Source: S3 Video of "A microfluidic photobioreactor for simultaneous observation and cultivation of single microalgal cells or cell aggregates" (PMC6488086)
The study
The authors build a PDMS-glass microfluidic chip with shallow chambers (4.5 µm high, confining cells to one layer) and an LED mounted in the microscope's objective revolver, and test it by culturing the green microalga Chlorella sorokiniana photoautotrophically at different light intensities.

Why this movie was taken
It is the high-light example of three intensities tested (19, 110 and 1941 µmol/(m² s)); 1941 is the maximum of the LED. The label in the frames prints the unit as mmol, whereas the paper's text gives µmol. One chamber is shown, starting from a single cell, in TP medium (no acetate) perfused through neighbouring supply channels, at about 30°C and ambient CO2. Transmitted-light colour images, 40x air objective, no fluorescent marker; the green is the cells' own colour. The LED is switched off during imaging. The paper states imaging every 30 min; the printed clock runs from 0.0 to 30.0 h. Some file frames are repeats. Scale bar 10 µm.

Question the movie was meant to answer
How does a single C. sorokiniana cell, and any progeny, behave over time under the highest light intensity?

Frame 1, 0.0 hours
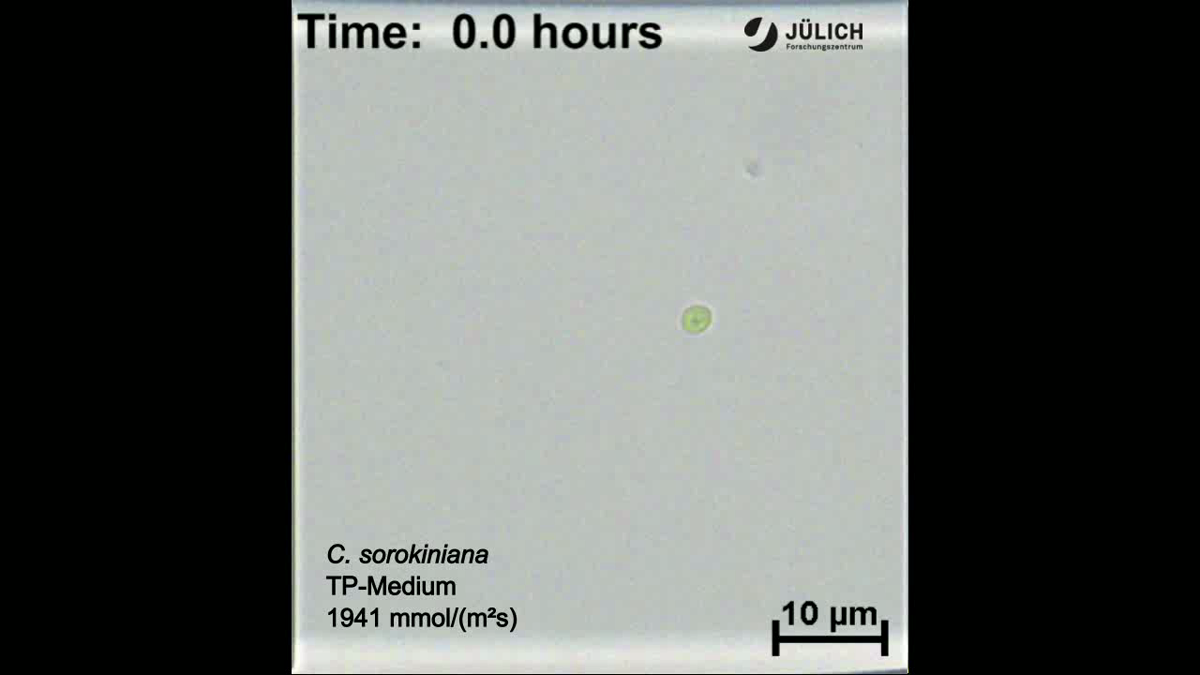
A single *Chlorella sorokiniana* cell is about to live on light and CO2 alone, since the medium offers no acetate. In this species a thin rigid wall encloses a nucleus, mitochondria and one cup-shaped chloroplast with a starch-sheathed pyrenoid, where Rubisco is concentrated. Chlorella is known to reproduce by multiple fission: the cell enlarges severalfold in G1 on photosynthate, then replicates its DNA and divides in quick succession inside the mother wall, which ruptures to free two, four, eight or more autospores. It has no flagella, so any later displacement would come from flow, growth or pushing by neighbours.

The experiment asks whether about 1941 µmol/(m² s), near full sunlight, drives this cycle fast or overwhelms it. Excess excitation can damage photosystem II and generate reactive oxygen, while repair, heat dissipation and pigment reduction oppose this. With no neighbours to shade it, this cell takes the full dose.

At the start the cell is intact, rounded and evenly green, so it retains chlorophyll. At roughly 2.7 µm across, with no internal partitions, it is probably a young cell early in G1. The small dark spot near its centre could be the pyrenoid or an optical effect. Growth and photodamage cannot yet be judged.

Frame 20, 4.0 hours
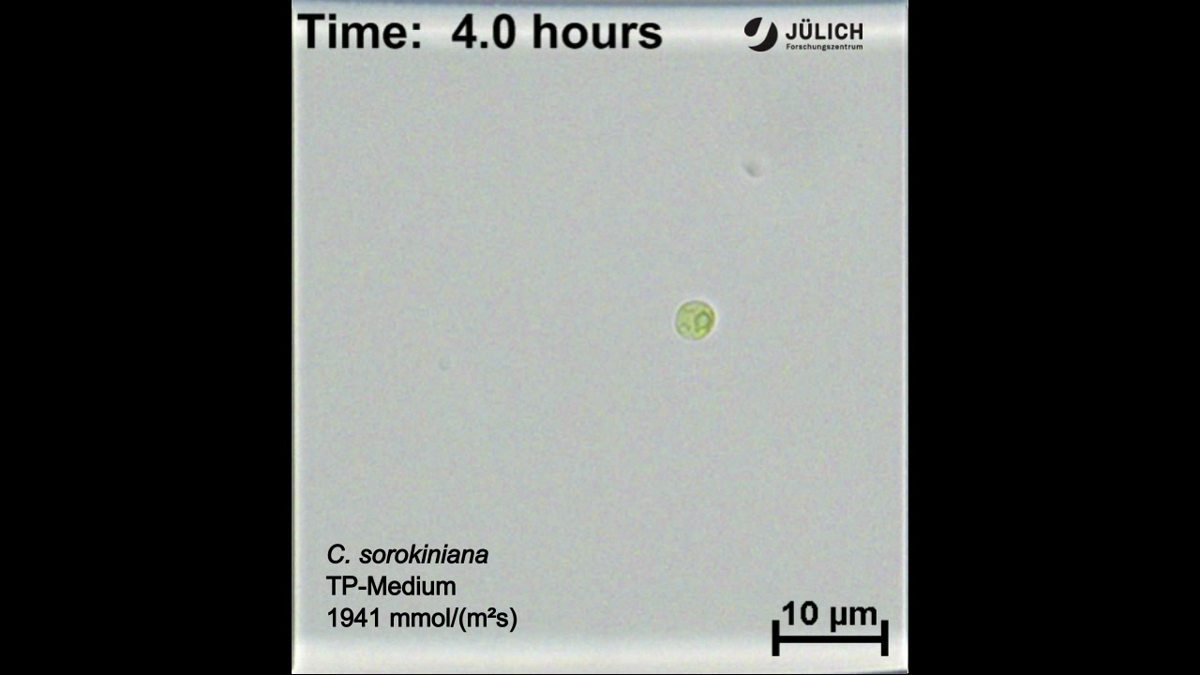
The cell is growing in G1, so full-intensity light is so far feeding it rather than stopping it. Its diameter rises from about 2.7 to 3.7 µm, slowly in the first hour and faster afterwards, which for a sphere means roughly 2.5 times the volume in four hours. With no acetate supplied, the new material most likely comes from CO2 fixed in the chloroplast. Swelling by water uptake could also enlarge a cell, but steady growth with retained chlorophyll and increasing internal structure fits biosynthesis better.

From about 2 hours a ring-like body becomes distinct off-centre and enlarges. It is probably the pyrenoid with starch plates around it, which would fit surplus carbon being stored, though a vacuole is possible without a stain. The earlier central spot may be the same body. By 4 hours the interior is patchier, perhaps from starch grains or chloroplast lobes, but there are no clear division walls. Photodamage without bleaching cannot be excluded.

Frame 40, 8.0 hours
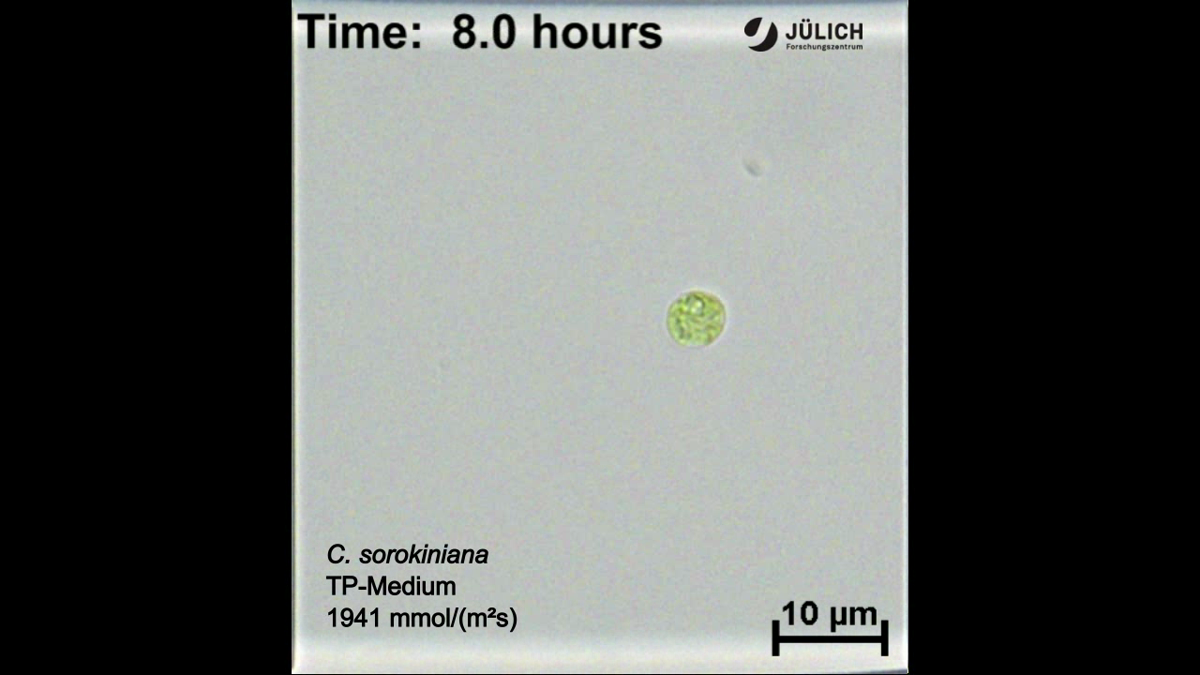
The cell keeps growing at a steady pace, with no sign that intense light is slowing it. Its diameter rises from about 3.7 to 5.2 µm, which means roughly 2.4 to 2.8 times the volume in four hours and six to seven times the starting volume. It is now wider than the 4.5 µm chamber is high, so the roof probably flattens it slightly.

The green holds over about twice the projected area, so the cell is probably making chlorophyll as it expands, which argues against bleaching and simple swelling. Dark granules multiply from about 4.5 hours. They may be starch, with lipid or polyphosphate also possible, and would fit carbon being stored for division. The presumed pyrenoid shifts along the periphery by 8 hours, through rotation of the cell or reorganisation of the chloroplast.

The cell now has volume for at least four autospores of the original size. DNA replication may have begun, but there are no clear partitions.

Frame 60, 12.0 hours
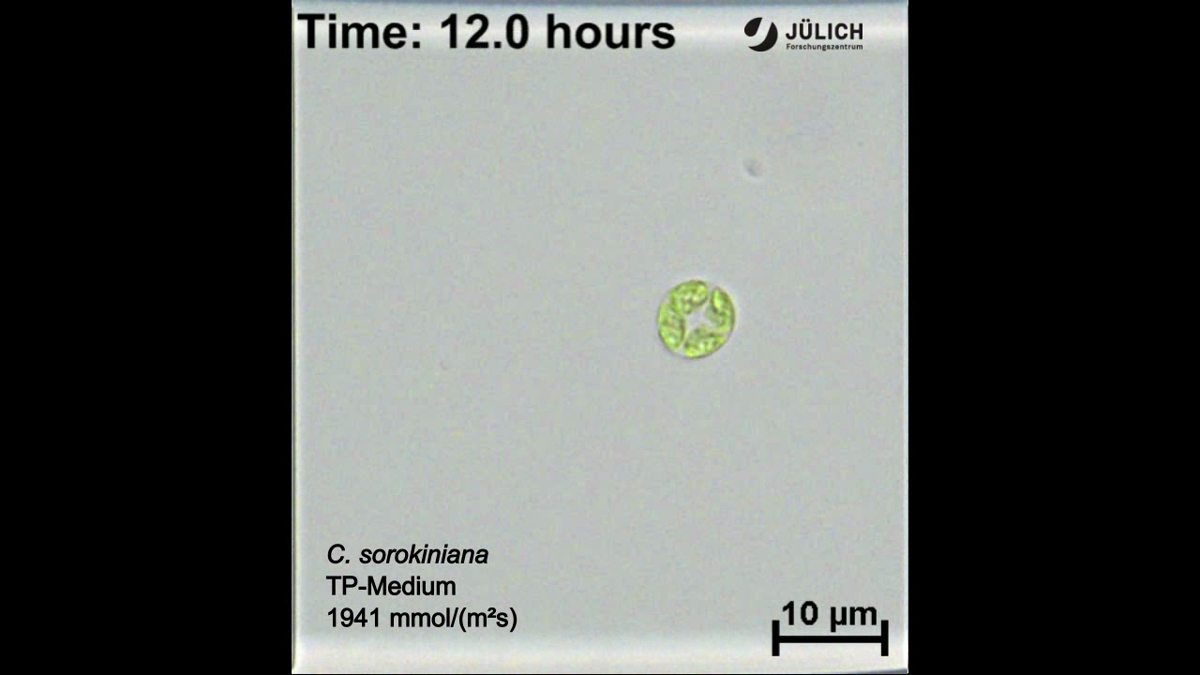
The cell has switched from growth to multiple fission: its chloroplast has been partitioned into two and then four while still enclosed in the mother wall. Enlargement continues to about 7.0 µm, roughly 1.8 times the projected area at 8 hours, but from about 9.5 hours a colourless crescent opens at one side as the chloroplast withdraws. This is probably cytoplasm, perhaps holding the nucleus, or vacuole, so late swelling is not all photosynthetic growth. By 11 hours a cleft separates two green bodies, by 11.5 hours there are four, and by 12 hours these surround a star-shaped clear centre.

The two-to-four order within half an hour fits successive divisions better than a merely lobed chloroplast. In the related alga Parachlorella kessleri each mitosis coincides with, or is immediately followed by, chloroplast and protoplast fission (PMC8232753), so each body may already belong to a young protoplast with its own nucleus. Nuclei and daughter membranes cannot be resolved here, and the centre may still be shared cytoplasm. All four bodies keep their green, so the brightest light has permitted a first round of division. No autospore has been released, and further rounds remain possible.

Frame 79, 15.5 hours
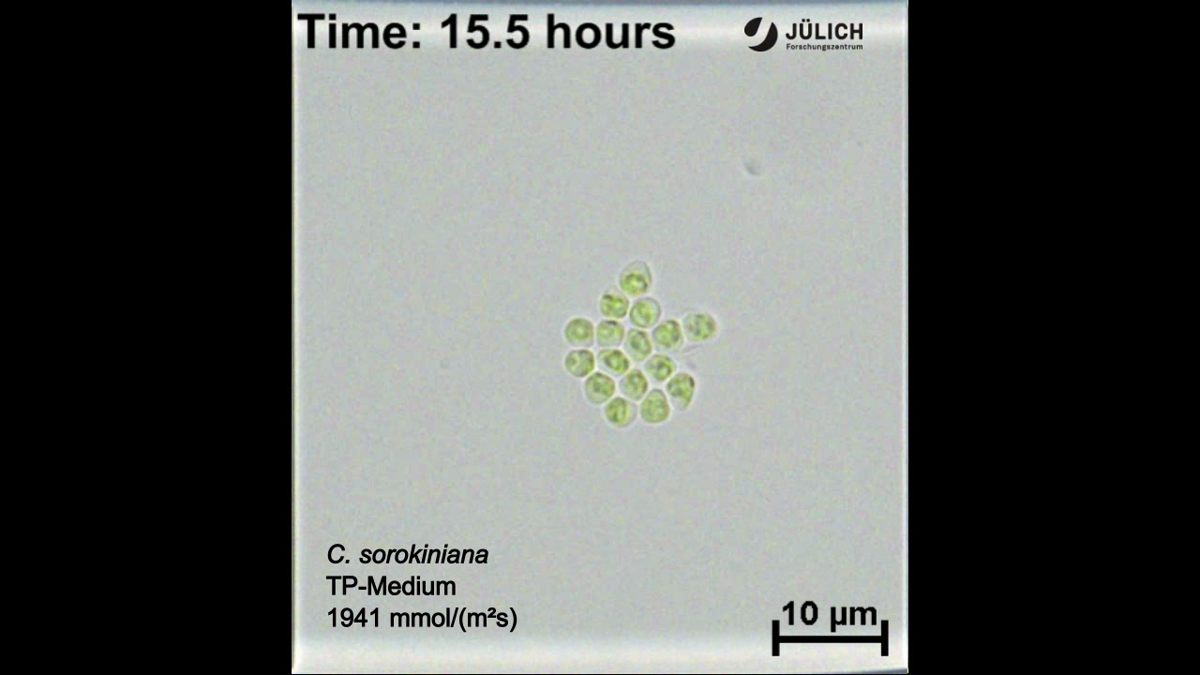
The cell completes multiple fission and releases 16 autospores, meaning four rounds of division from one mother. Its four green bodies become about eight around the clear centre by 12.5 hours, then more appear in the centre itself by 13.0 to 13.5 hours, while the mother widens only from about 7.0 to 7.4 µm. Partitioning has therefore largely replaced growth, probably as daughters take over the shared cytoplasm and build their own walls.

The mother is still closed at 14.0 hours and has opened by 14.5 hours, probably through wall-digesting enzymes and pressure from within. The daughters spill out to one side as a single layer, leaving thin filmy strands near the mother's former site that are probably wall remnants.

Each autospore is about 2.7 µm across, like the founder, so the cell stored roughly 16 daughters' worth of volume before dividing: about 3.5 hours per doubling under the brightest light. All remain green, many with a clear cap beside the chloroplast. Over the last hour they round up and shift slightly, without obvious growth yet.

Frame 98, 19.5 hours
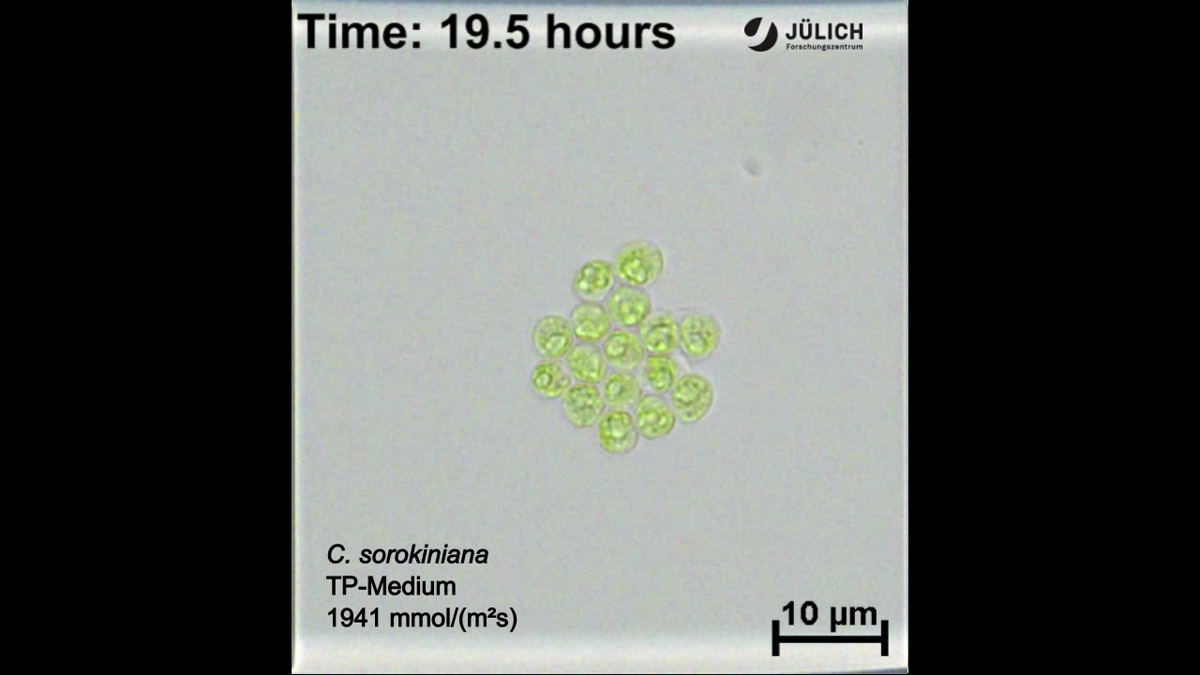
The 16 daughters have entered their own G1 growth phase, so the founder's progeny also tolerate the brightest light. Mean diameter rises from about 2.7 to 3.7 µm, slowly until about 17 hours and then faster, or roughly 2.5 times the volume. That nearly repeats the founder's first four hours, arguing against accumulated photodamage slowing this generation, though mild damage balanced by repair would not show.

Their green persists as they enlarge, so they are probably making chlorophyll. A ring-like body becomes distinct in most cells, again probably the pyrenoid with its starch sheath. No cell shows division partitions.

Growth is uneven: diameters now span about 3.2 to 4.2 µm, roughly a twofold range in volume. The cell at the top was already among the largest at 15.5 hours, so unequal partitioning of the mother may contribute. Small cells occur both inside and at the edge, so crowding alone does not explain them. The sisters keep their neighbours while expansion pushes the cluster outward as a single layer, leaving little overlap to shade them.

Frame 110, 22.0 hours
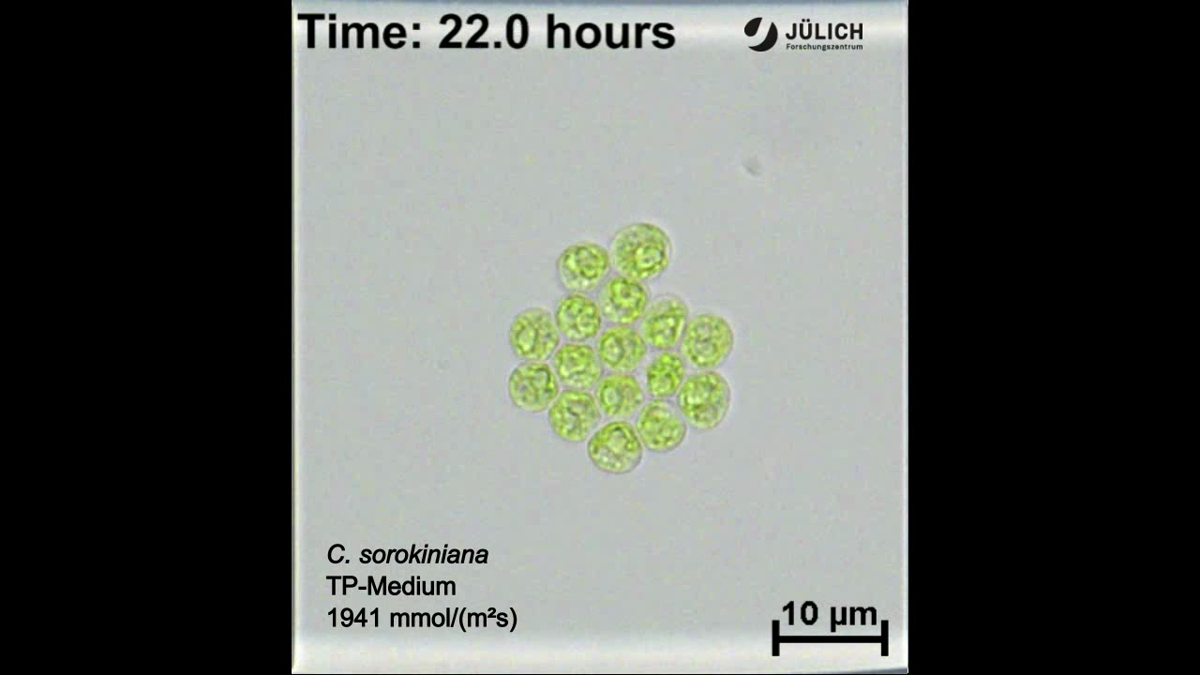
The 16 daughters are still in G1, and the brightest light continues to drive steady growth. Mean diameter rises from about 3.7 to 4.5 µm, close to 1.8 times the volume in 2.5 hours, if the cells are still roughly spherical. This is near the founder's size at the same stage, so there is still no sign of cumulative photoinhibition. The cells stay green and turn more granular, probably as starch accumulates, and none is partitioned.

Growth is not uniform. The top cell reaches about 5.4 µm, wider than the chamber is high and probably slightly flattened. A small cell on the cluster's flank grows to about 4.5 µm, nearly catching up with its neighbours, whereas the densest-looking small cell inside reaches only about 3.4 µm. Local CO2 depletion or a poor inheritance could explain that lag, but other inner cells grow well.

As the sisters enlarge, they flatten against each other where tightly packed and push the layer outward, keeping their neighbours.

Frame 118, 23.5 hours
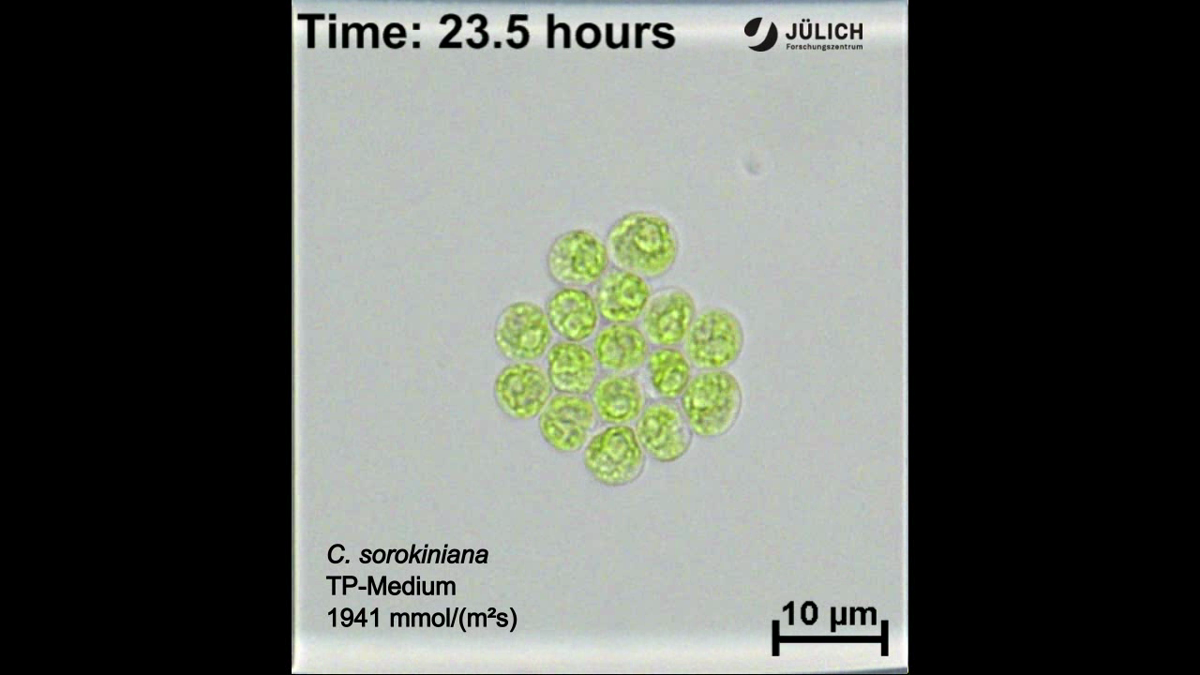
The daughters are still growing in late G1, and one is just starting fission. Mean diameter rises from about 4.5 to 5.0 µm, roughly 1.3 to 1.4 times the volume in 1.5 hours, so growth continues at close to the earlier pace under full light. All 16 remain green and granular. In one sister beside the lowest cell a cleft now cuts into the chloroplast from one side; no other sister is partitioned.

In several cells, clearest along the flank near the densest small cell, the chloroplast leaves a colourless crescent under the wall. The founder showed one about 1.5 hours before its plastid split, so this could be early preparation for division. Rotation exposing the cup's open side is an alternative, since one crescent changes position.

Growth now looks faster at the rim: the top cell reaches about 6.1 µm and an outer flank cell nearly 6, while most inner cells stay near 4.5 to 5. Earlier I saw little effect of crowding; local CO2 depletion or mechanical confinement now seems more plausible, although inherited size differences still contribute.

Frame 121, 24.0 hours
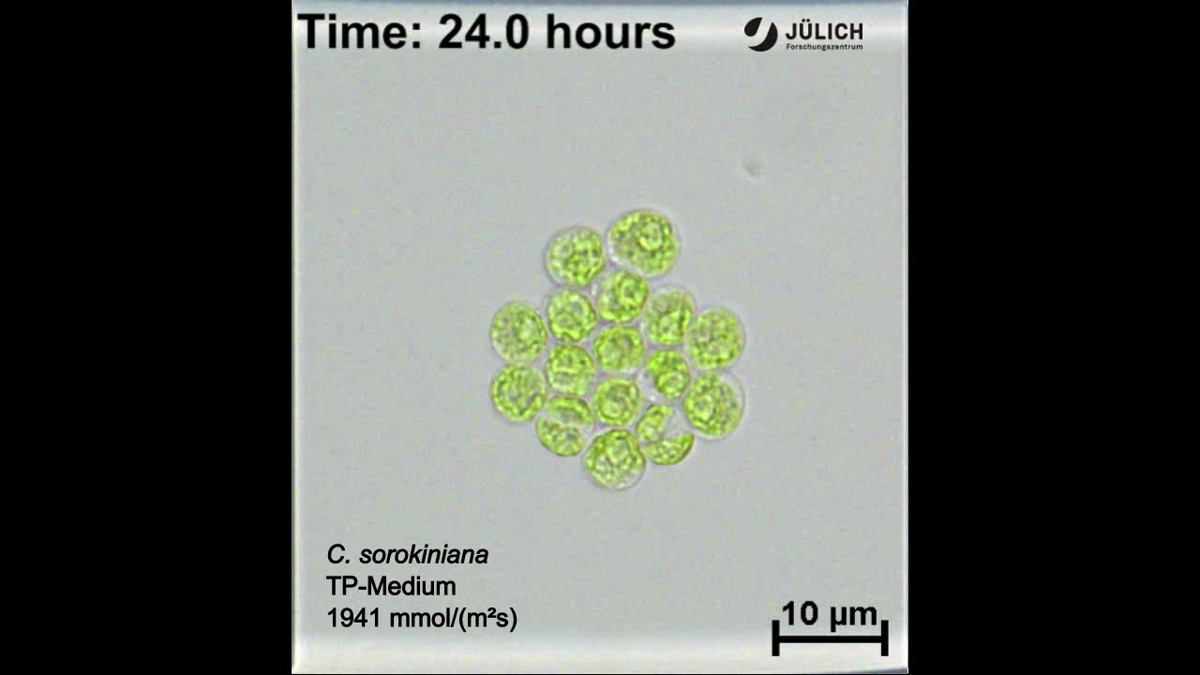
Two daughters are now clearly in multiple fission, so this generation can also progress from growth to division under full light. In both cells flanking the lowest cell of the cluster, the chloroplast has split into two green bodies, separated by a clear band in one, where the cleft has now run through, and a colourless wedge in the other. The wedge cell had shown a clear crescent for about an hour, which strengthens the idea that chloroplast withdrawal precedes plastid division.

Both cells are only about 5.2 µm across, smaller than the founder when it split, while the larger top cell, about 6.3 µm, is still undivided though its thin crescent is now clearer. Size alone therefore does not set timing. In Chlamydomonas, a cell must reach a minimum size to commit to division, and larger mothers divide more times (PMC10977881), so these two may yield fewer daughters, perhaps eight. The remaining sisters stay green and enlarge slightly.

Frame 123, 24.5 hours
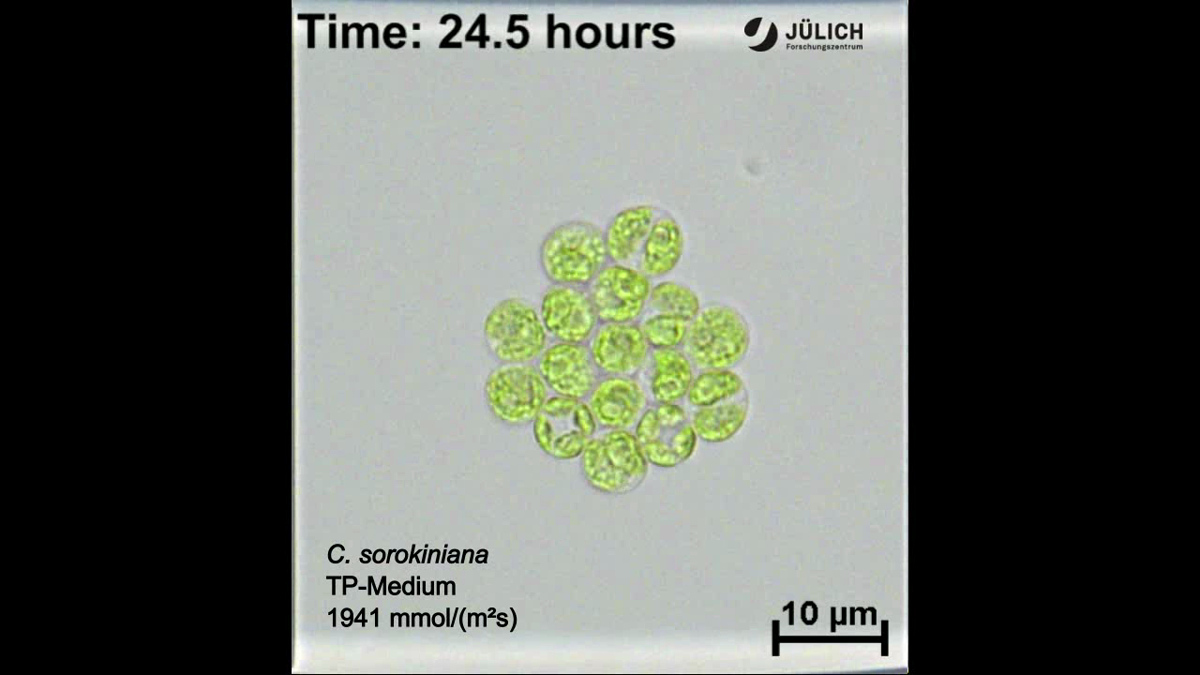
Multiple fission is now spreading through the second generation, with five of the 16 sisters partitioned. The two cells that led have gone from two green bodies to four around a star-shaped clear centre, repeating the founder's pattern, within half an hour. They barely widen, so partitioning again replaces growth.

In three others, the top cell, the lower outer flank cell and an inner neighbour, the chloroplast has split in two across a clear cleft. The first two had carried crescents since about 23.0 hours, so chloroplast withdrawal again precedes plastid division by about 1.5 hours, much as in the founder. The lead is not fixed, since the lowest cell has shown a pale crescent for over two hours and is still undivided.

These cells range from roughly 5.4 to 6.7 µm, and larger undivided sisters surround the leaders, so size alone still does not set timing. Onset about ten hours after release resembles the founder's schedule, suggesting an inherited, loosely synchronous cycle. All keep their green; none has released daughters.

